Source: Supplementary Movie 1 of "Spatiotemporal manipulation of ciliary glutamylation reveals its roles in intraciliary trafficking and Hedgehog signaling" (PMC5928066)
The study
The authors build a chemically inducible tool for altering tubulin modifications inside the primary cilium of living cells, and use it to test what tubulin glutamylation does there. The tool uses rapamycin, which makes two protein domains, FKBP and FRB, bind each other.

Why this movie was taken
It is a test of the tool with no enzyme attached. NIH3T3 mouse fibroblasts were co-transfected with two constructs, serum-starved for 24 h to induce cilia, and given 100 nM rapamycin. Left panel (cyan): Cerulean3-FRB-MAP4m, the anchor, which labels the ciliary axoneme (microtubule core) and gives a weaker signal in the cytosol. Middle panel (yellow-green): YFP-FKBP, a soluble protein expressed in the cytosol. Right panel: merge of the two. The white arrows mark the labelled axoneme. Live widefield fluorescence, one image every 30 s for 19.5 min according to the legend (the file has 39 frames); no clock is printed, and the frame at which rapamycin was added is not stated. Scale bar 10 µm.

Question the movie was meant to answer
Does the distribution of YFP-FKBP in the cell change during rapamycin treatment, and if so, where and how fast?

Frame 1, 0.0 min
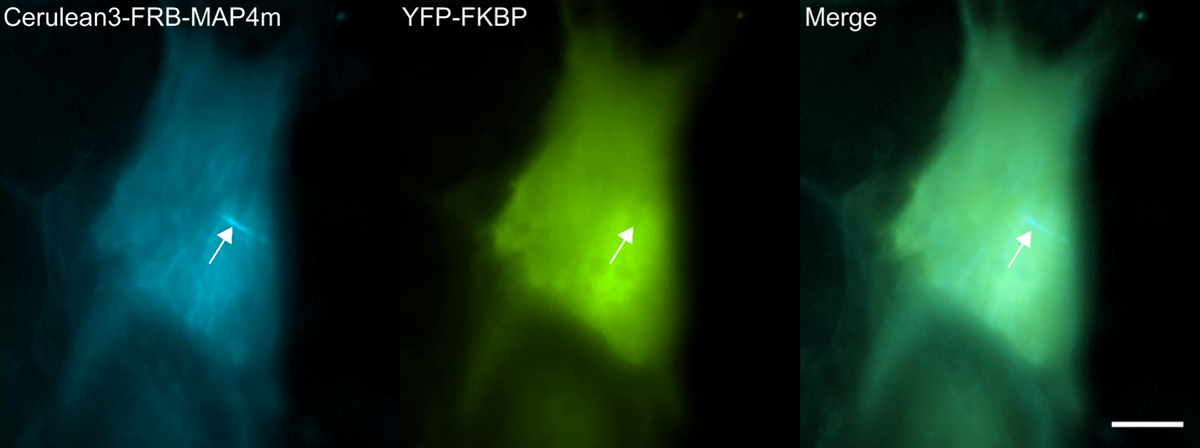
A serum-starved fibroblast carries one primary cilium, a membrane-sheathed antenna built on a microtubule axoneme that grows from a centriole-derived basal body. The axoneme's tubulin carries modifications such as glutamylation, and the tool aims to bring enzymes to it on demand. Here the anchor, Cerulean3-FRB-MAP4m, holds FRB on the axoneme, while YFP-FKBP should diffuse freely. Rapamycin crosses membranes and bridges FKBP to FRB, so any YFP-FKBP that enters the cilium could be trapped there. Other work shows that soluble proteins of this size can diffuse through the cilium base, so entry need not require active transport.

At this moment the anchor is in place but the YFP-FKBP is not visibly recruited. Cerulean3-FRB-MAP4m marks a short, straight axoneme of a few micrometres, above a weaker cell-wide signal with faint fibres that are probably cytoplasmic microtubules. YFP-FKBP fills the cell without a matching line at the arrow, and the axoneme stands out in the merge by its anchor signal alone. The brighter YFP region beside and below the cilium is probably thicker cytoplasm, since widefield sums light through depth; that background could also hide a small ciliary pool. This looks like the unbound state, though the time of rapamycin addition is unknown.

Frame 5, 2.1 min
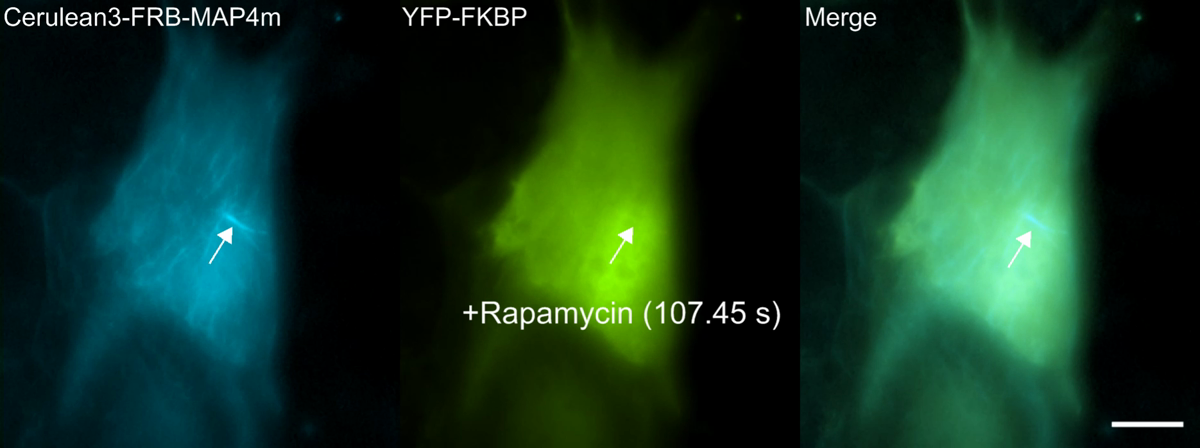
Rapamycin has only just been added, and YFP-FKBP is still distributed essentially as an unbound, soluble protein. The printed label marks addition at 107.45 s, so the preceding images are a pre-drug baseline, which settles the earlier uncertainty about timing. Through that baseline the axoneme keeps its Cerulean3-FRB-MAP4m signal and no YFP-FKBP line forms along it, so the anchor alone does not visibly concentrate its partner. About 20 s after addition there is at most a first trace of YFP-FKBP at the axoneme, roughly a tenth of a fully formed line's strength would be, and sharper focus in this image could explain part of it.

So little recruitment is expected this early. Rapamycin must mix through the medium, cross the plasma membrane and bind FKBP before the complex can capture FRB, and YFP-FKBP must also enter the cilium. Anchor in the cell body probably competes for the same complexes.

The cilium is already moving without the drug: its outer part goes from nearly straight to a gentle curve by about 1 min and keeps it. Bending at this stage cannot be an effect of recruitment; passive flexing or a tilt is likely.

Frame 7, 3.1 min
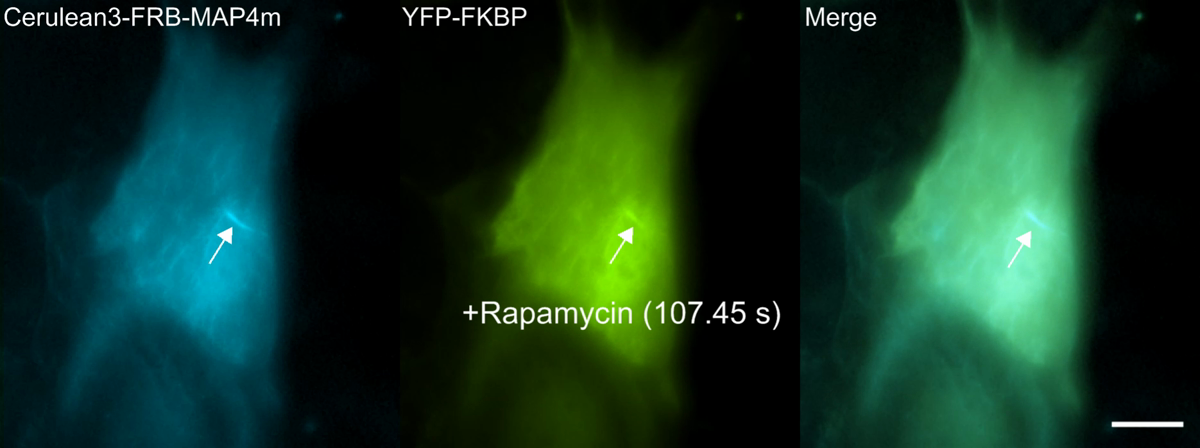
Rapamycin is now linking YFP-FKBP to the anchor, and the soluble protein has begun to accumulate on the axoneme. A faint YFP line appears by 2.6 min and is distinct at 3.1 min, about 50 and 80 s after the printed addition time, lying along the axoneme marked by Cerulean3-FRB-MAP4m. A small anchor-bright spot at the far end gains YFP by 2.6 min too, so capture reaches both ends within one image interval. The anchor's own axonemal signal changes little, so the partner is moving to a pre-existing scaffold. Bleed-through of anchor signal would have been present before the drug.

YFP-FKBP also begins to outline fine fibres in the cell body, and its fine pattern comes to match the anchor's over the same minute. The anchor's fibres do not sharpen in parallel, so refocusing alone is an unlikely cause; cytoplasmic anchor on microtubules is probably capturing YFP-FKBP too. Recruitment therefore includes the cilium but is not exclusive to it. Most YFP-FKBP still fills the cytoplasm. Diffusion into the cilium followed by trapping would explain the rise, although complexes preformed in the cytosol could also enter.

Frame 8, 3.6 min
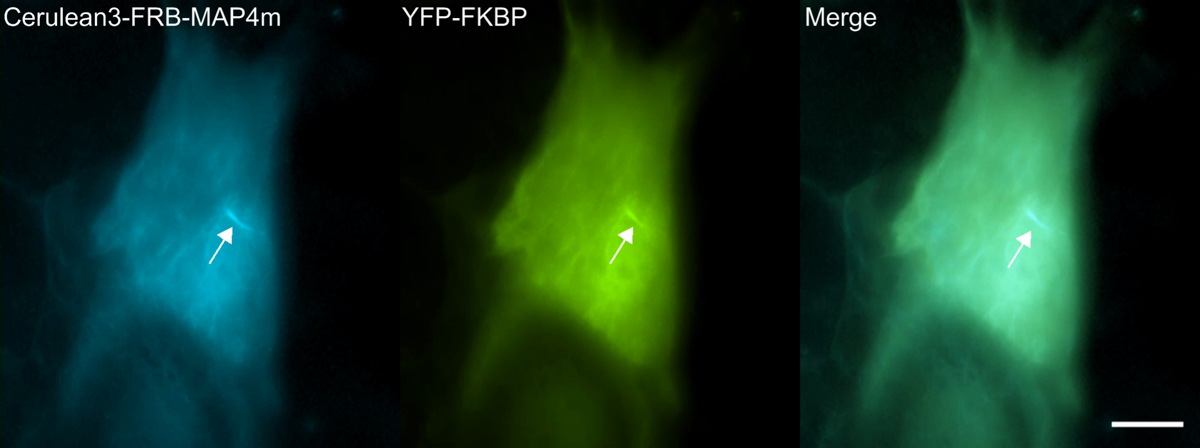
The axoneme is still capturing YFP-FKBP: about 110 s after the printed addition time, the cilium's YFP line is brighter and sharper against the cytoplasm than 30 s earlier. It now follows most of the length marked by Cerulean3-FRB-MAP4m, whose own signal changes little, so the existing FRB sites are probably filling up rather than new anchor arriving.

The YFP line is strongest at one end and fades toward the other, much as the anchor does, so uneven anchor or a tilted cilium explains the fading. A slow front moving along the shaft is unlikely, because the far end carried YFP as early as the near end. A soluble protein should diffuse along a few micrometres in seconds, so a rise over tens of seconds more likely reflects drug entry, complex formation or passage through the ciliary base.

YFP-FKBP also still marks faint cytoplasmic fibres, consistent with capture by anchor there. The cytosolic pool shows no obvious depletion, as expected if the tiny cilium takes only a small share.

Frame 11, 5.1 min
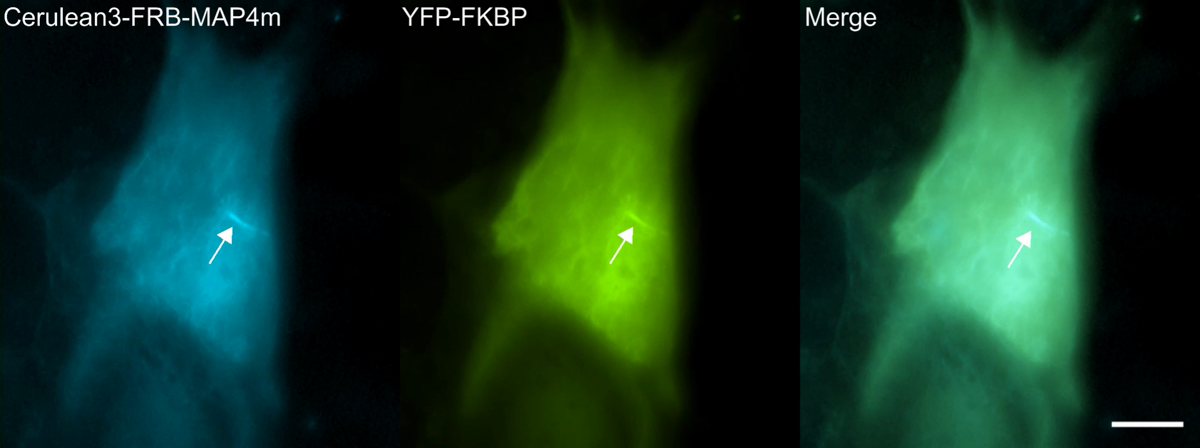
YFP-FKBP is now held on the axoneme at a nearly steady level: the fast rise levelled off by about 4.1 to 4.6 min, roughly 140 to 170 s after the printed addition time, and the YFP signal relative to the anchor gains little more by 5.1 min. Persistence across successive images fits stable FKBP–rapamycin–FRB bridges, though individual molecules could still exchange with the anchor.

The YFP line does look longer than at 3.6 min, but this should not be read as a recruitment front. Cerulean3-FRB-MAP4m also shows more of the fainter outer shaft, and the line lies at a slightly shallower angle in both signals. The cilium has therefore probably tilted or come better into focus. Axoneme growth within 90 s is less likely.

YFP-FKBP still marks weak fibres in the cell body, and the large cytosolic pool is not visibly depleted. Free protein therefore probably does not limit ciliary capture. Filling of the accessible FRB sites, or a balance of capture and loss, would explain the levelling.

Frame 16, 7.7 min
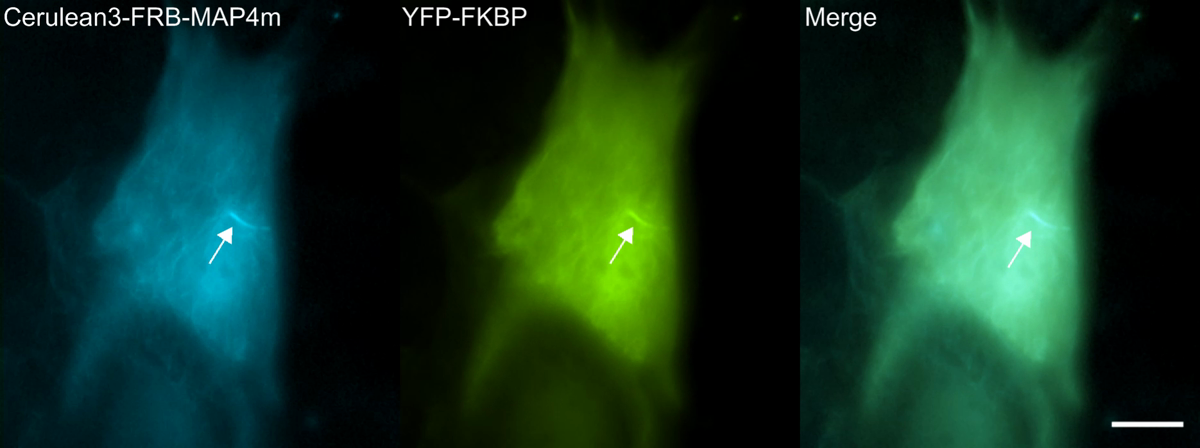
The axoneme is holding the YFP-FKBP it captured, at a plateau. The YFP line stays bright along the anchor-marked axoneme from 5.1 to 7.7 min, about 6 min after the printed addition time, with at most a slight further gain relative to the anchor. The fast phase was therefore the first two minutes or so after the line appeared. Most accessible FRB sites may now be occupied, or binding and loss may be balanced; brightness alone cannot separate these. The very brightest part of the line is clipped in the display, but the fainter outer shaft, which is not, has levelled off too.

The cilium also changes pose. Its shaft is nearly straight at about 6.2 to 6.7 min, then bends again, ending as a curve with its faint end running toward the cell edge. Cerulean3-FRB-MAP4m and YFP-FKBP follow the same curve, so the captured protein moves with the axoneme. Passive bending or tilting is likelier than growth.

Cytoplasmic fibres look slightly crisper in both signals, so a focus change could explain this without further capture there. The large cytosolic YFP-FKBP pool remains.

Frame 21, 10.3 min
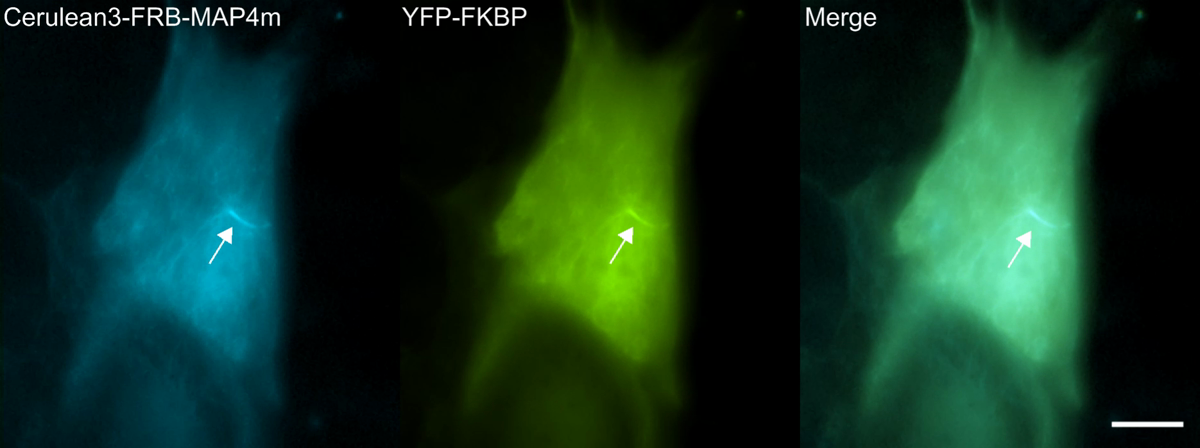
The axoneme is holding its captured YFP-FKBP at a near-steady level, which supports the plateau. About 8.5 min after the printed addition time, the YFP line still follows the anchor-marked axoneme, and its small rises and dips are no larger than the differences between neighbouring images. Either the accessible FRB sites are mostly filled or capture now balances loss. The outer shaft is strongly curved here, and both proteins follow it, as expected if they remain tethered to the same moving axoneme.

YFP-FKBP also marks cytoplasmic fibres around the cilium's brighter end. One becomes traceable between about 8.7 and 10.3 min, running from that end back into the cell body, away from the faint end. If these are anchor-bearing microtubules converging on the basal body's centriolar region, the brighter end is probably the base and the fainter end, toward the cell edge, the tip. Focus affects how clearly they show, so this orientation is tentative.

The brighter end has also travelled: since the start it has moved roughly 1.2 µm relative to a nearby vacuole-like dark spot, away from the bright, probably thicker cytoplasm. That shift began before the drug, so it is probably ordinary repositioning or tilting of the cilium. The large cytosolic YFP-FKBP pool persists, so the plateau probably does not reflect exhaustion of the soluble protein.

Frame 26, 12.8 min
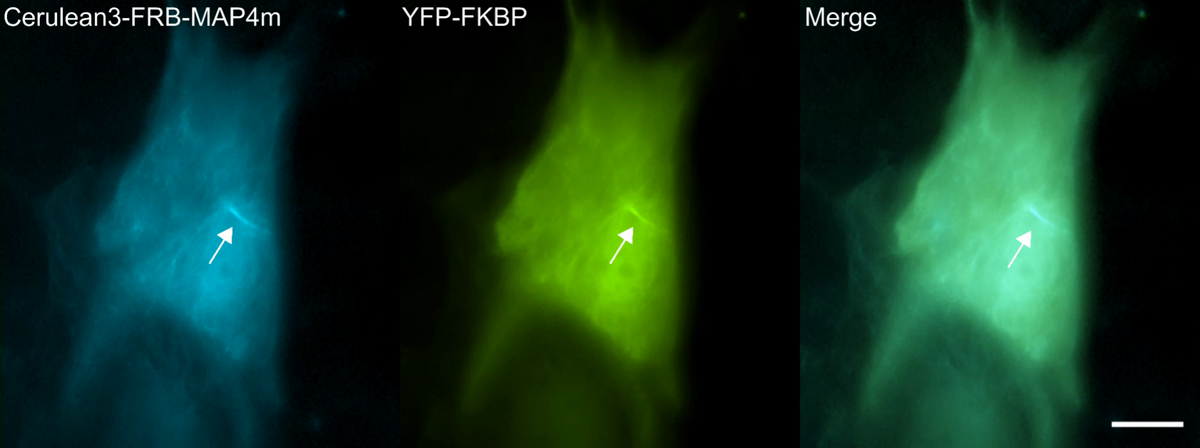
The axoneme still holds its YFP-FKBP about 11 min after the printed addition time, with no sustained rise or fall, so the plateau has now lasted several minutes. Recruited protein therefore shows no net loss, whether because individual bridges last or because lost molecules are replaced.

The cilium's outer part straightens from about 11.8 min and its far end becomes fainter, with both proteins following the same shape. Because Cerulean3-FRB-MAP4m fades there along with YFP-FKBP, the far end has probably tilted out of focus; selective release of YFP-FKBP or axoneme shortening is less likely. Bending of the membrane-sheathed shaft by fluid or cell movement could produce such small changes.

Anchor-marked fibres again converge near the cilium's brighter end, modestly strengthening the case that this is the base, near the centrioles. YFP-FKBP still fills the cytoplasm, so the captured ciliary pool remains a small part of the total.

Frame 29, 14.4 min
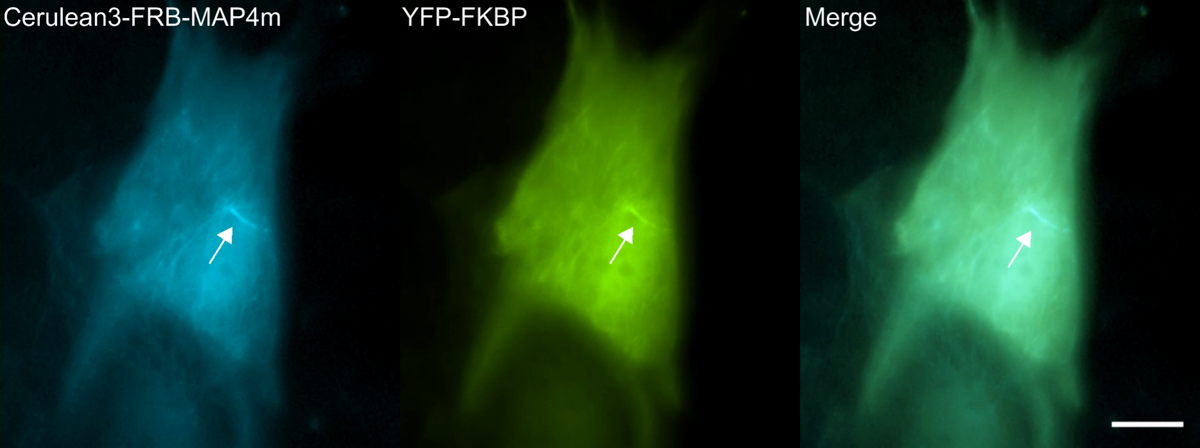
The axoneme keeps its YFP-FKBP about 12.5 min after the printed addition time. The line's brighter end has dimmed slightly, by about a tenth, but Cerulean3-FRB-MAP4m dims with it and the YFP signal relative to the anchor is unchanged. This is therefore better explained by a small tilt or focus change than by release of YFP-FKBP. The tool has reached a lasting occupied state, although steady occupancy still cannot show whether individual molecules stay bound or exchange.

The shaft's shape hardly changes, but its faint far end brightens again in both signals and is easier to follow toward the cell edge. This reversal supports the earlier reading that the far end had tilted out of focus; lasting axoneme shortening or selective loss of YFP-FKBP would not readily explain it. One end dimming while the other brightens is what a slight rocking of the cilium would produce, perhaps pushed by fluid or by cell movement.

The fine cytoplasmic fibres keep the same match between the two signals, so there is no sign of further capture on microtubules. The cytosolic YFP-FKBP pool remains large.

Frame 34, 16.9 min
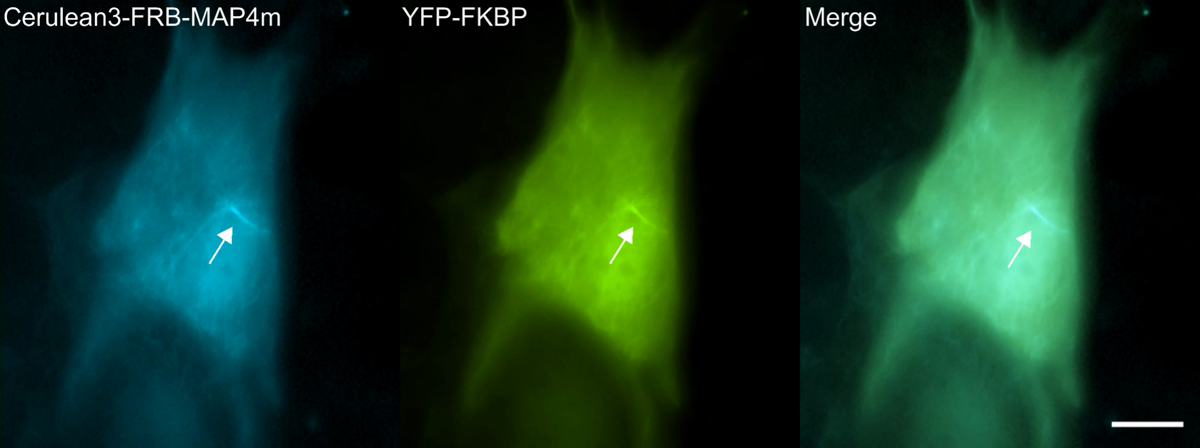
The axoneme still holds its YFP-FKBP at the plateau about 15 min after the printed addition time. The YFP line stays on the anchor-marked axoneme, with no sustained gain or loss relative to the anchor. Occupancy has therefore been roughly steady for about 12 min. The shaft shifts only slightly in pose, and both proteins follow it.

The fibre running from the cilium's brighter end back into the cell body is still there, several minutes after it first became traceable, and is a little clearer. It appears in both Cerulean3-FRB-MAP4m and YFP-FKBP, so it is probably an anchor-bearing microtubule or bundle with captured YFP-FKBP. The brighter end has moved relative to the cytoplasm meanwhile, yet the fibres still meet it. This further supports that end as the base, with microtubules radiating from the centriolar region, though no centriole marker confirms it. The match between the two signals along the fibres is unchanged, so this is not a new wave of recruitment. The large cytosolic YFP-FKBP pool remains.

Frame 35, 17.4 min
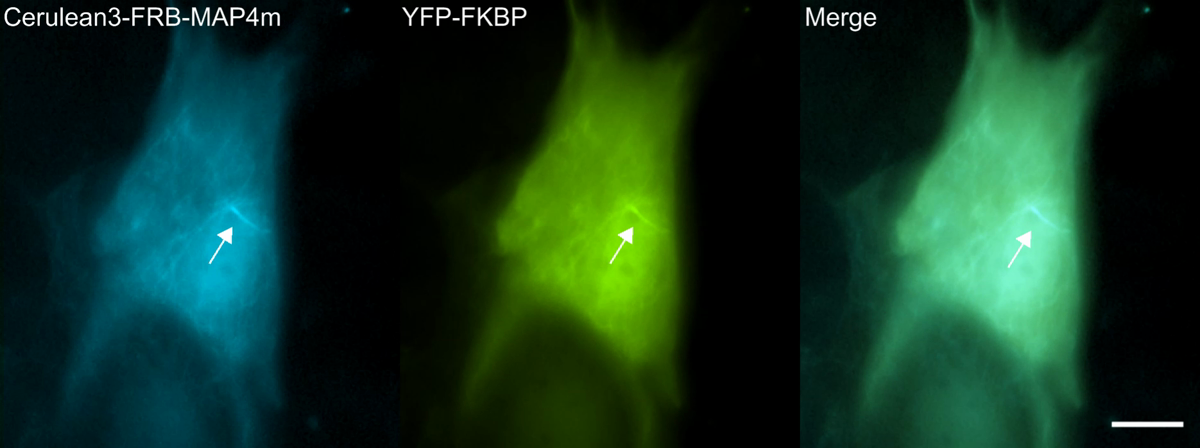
The axoneme keeps its YFP-FKBP at the same plateau, about 15.5 min after the printed addition time, and the system does not visibly change over this half minute. The shaft holds the same gentle curve and its faint far end is about as clear as before. YFP-FKBP follows Cerulean3-FRB-MAP4m along it, with the same signal relative to the anchor. With the shaft still, this is a clean look at steady occupancy, without the changes in pose that complicated earlier comparisons.

YFP-FKBP still marks the fibre that leaves the cilium's brighter end and arcs back into the cell body. Its persistence in the same place fits a microtubule anchored near the basal body, though overlap in depth could also make a passing microtubule appear to start there. The large soluble pool remains.

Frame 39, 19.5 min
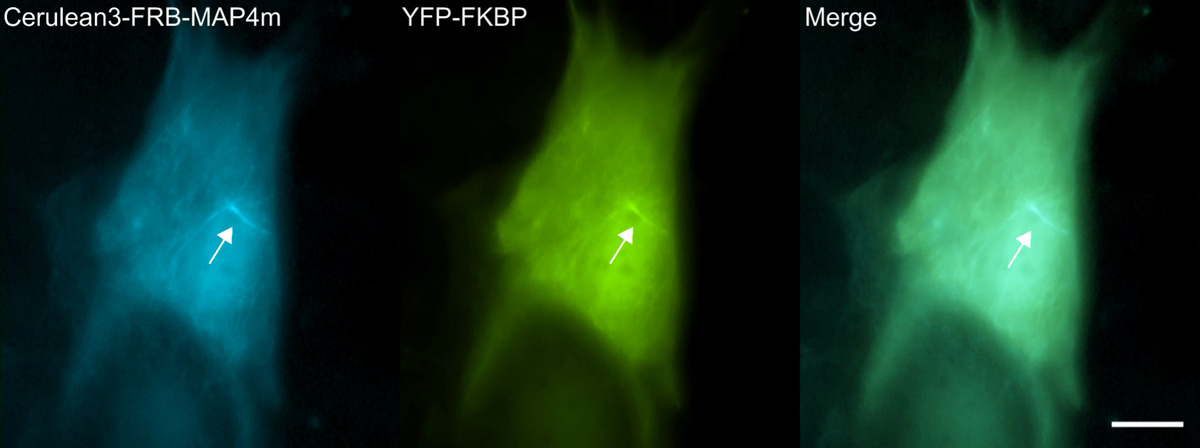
The axoneme still holds its YFP-FKBP when the movie ends, about 17.7 min after the printed addition time, so the captured state has lasted since the early rise. The line's brighter end is somewhat dimmer than during the first minutes of the plateau, but Cerulean3-FRB-MAP4m has dimmed in step, so the YFP signal per anchor is unchanged. That fits a small focus or tilt change, or some loss of visible anchor, better than release of YFP-FKBP. The shaft's curve is essentially that of 17.4 min.

The cilium's brighter end has moved about 1.5 µm over the movie relative to nearby cytoplasm, and anchor-marked fibres still fan out from it, including the one arcing back into the cell body. This is consistent with microtubules radiating from the basal body region and moving with it.

For this cell, the movie's question is answered: YFP-FKBP on the axoneme reaches half its final level about a minute after rapamycin addition, levels off by about two and a half minutes, then stays while a large soluble pool remains. Capture on cytoplasmic fibres suggests that an attached enzyme could also reach microtubules outside the cilium, although a later review reports little or no effect of the recruited deglutamylase on other glutamylated microtubules (PMC7970040). With no enzyme here, the movie does not test glutamylation itself.

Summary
The fibroblast's primary cilium is a membrane-sheathed antenna supported by an axoneme of microtubules. Cerulean3-FRB-MAP4m places FRB on that axoneme, while YFP-FKBP is soluble. Rapamycin bridges the two, so YFP-FKBP that reaches the axoneme can be retained there, probably after diffusing through the ciliary base.

Before the drug (0 to about 1.8 min, by the printed addition time), the anchor marked the axoneme but YFP-FKBP formed no matching line. A faint YFP line appeared by 2.6 min, was distinct at 3.1 min, strengthened through 3.6 min and levelled off by about 4.1 to 4.6 min. The far end gained YFP as early as the near end, so no slow front ran along the shaft. The YFP signal relative to the anchor then stayed near a plateau to 19.5 min, as expected if accessible FRB sites fill or binding balances loss. A modest late dimming of the line was shared by the anchor. The cilium flexed, tilted and shifted, and both proteins followed it. YFP-FKBP also appeared on cytoplasmic fibres, probably anchor-bearing microtubules, over the same minutes, while a large soluble pool remained.

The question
Yes: YFP-FKBP becomes concentrated along the axoneme. No line is visible at 0.0 or 2.1 min; it is faint at 2.6 min, about 50 s after addition, and clear at 3.1 and 3.6 min. Half the rise is complete about a minute after addition and nearly all of it by two and a half minutes, and the line persists at 10.3, 14.4 and 19.5 min. For this cell, the answer on place and approximate timing is clear. Focus and tilt changes, and clipping of the brightest part of the line in the display, make exact kinetics uncertain. The pre-drug baseline argues against bleed-through, but without a vehicle control or other cells, the movie only partly establishes rapamycin dependence and generality. It does not test glutamylation.

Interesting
First, YFP-FKBP comes to match the anchor's cytoplasmic fibres at the same time as it fills the axoneme, while the anchor's fibres do not sharpen. Capture on cytoplasmic microtubules is therefore likely, and the paper's movie of an FKBP-tagged deglutamylase shows a similar shift onto anchor outside the cilium. Whether an enzyme acts there is a separate question: a later review reports little or no effect on other glutamylated microtubules (PMC7970040). Tubulin co-labelling, nocodazole and an FRB-lacking anchor would test the capture; glutamylation staining of the cytoplasm would test the effect.

Second, fibres converge near the cilium's brighter end, including one that arcs into the cell body from about 9 to 10 min onward. They stay joined to that end while it moves. This suggests microtubules radiating from the basal body region and identifies that end as the base. Confidence is moderate, since widefield overlap could mimic contact; a centriole marker and confocal stacks would test it.

Third, the cilium is mobile: its outer shaft bends and straightens within minutes, and its brighter end moves about 1.5 µm relative to nearby cytoplasm. The first bend and the start of the shift come before the drug, so recruitment is not needed to explain them. Fluid, cell movement or tilt is likelier. Three-dimensional imaging under vehicle, rapamycin without FRB, and controlled flow would separate these, and would show whether the axoneme's length stays constant.

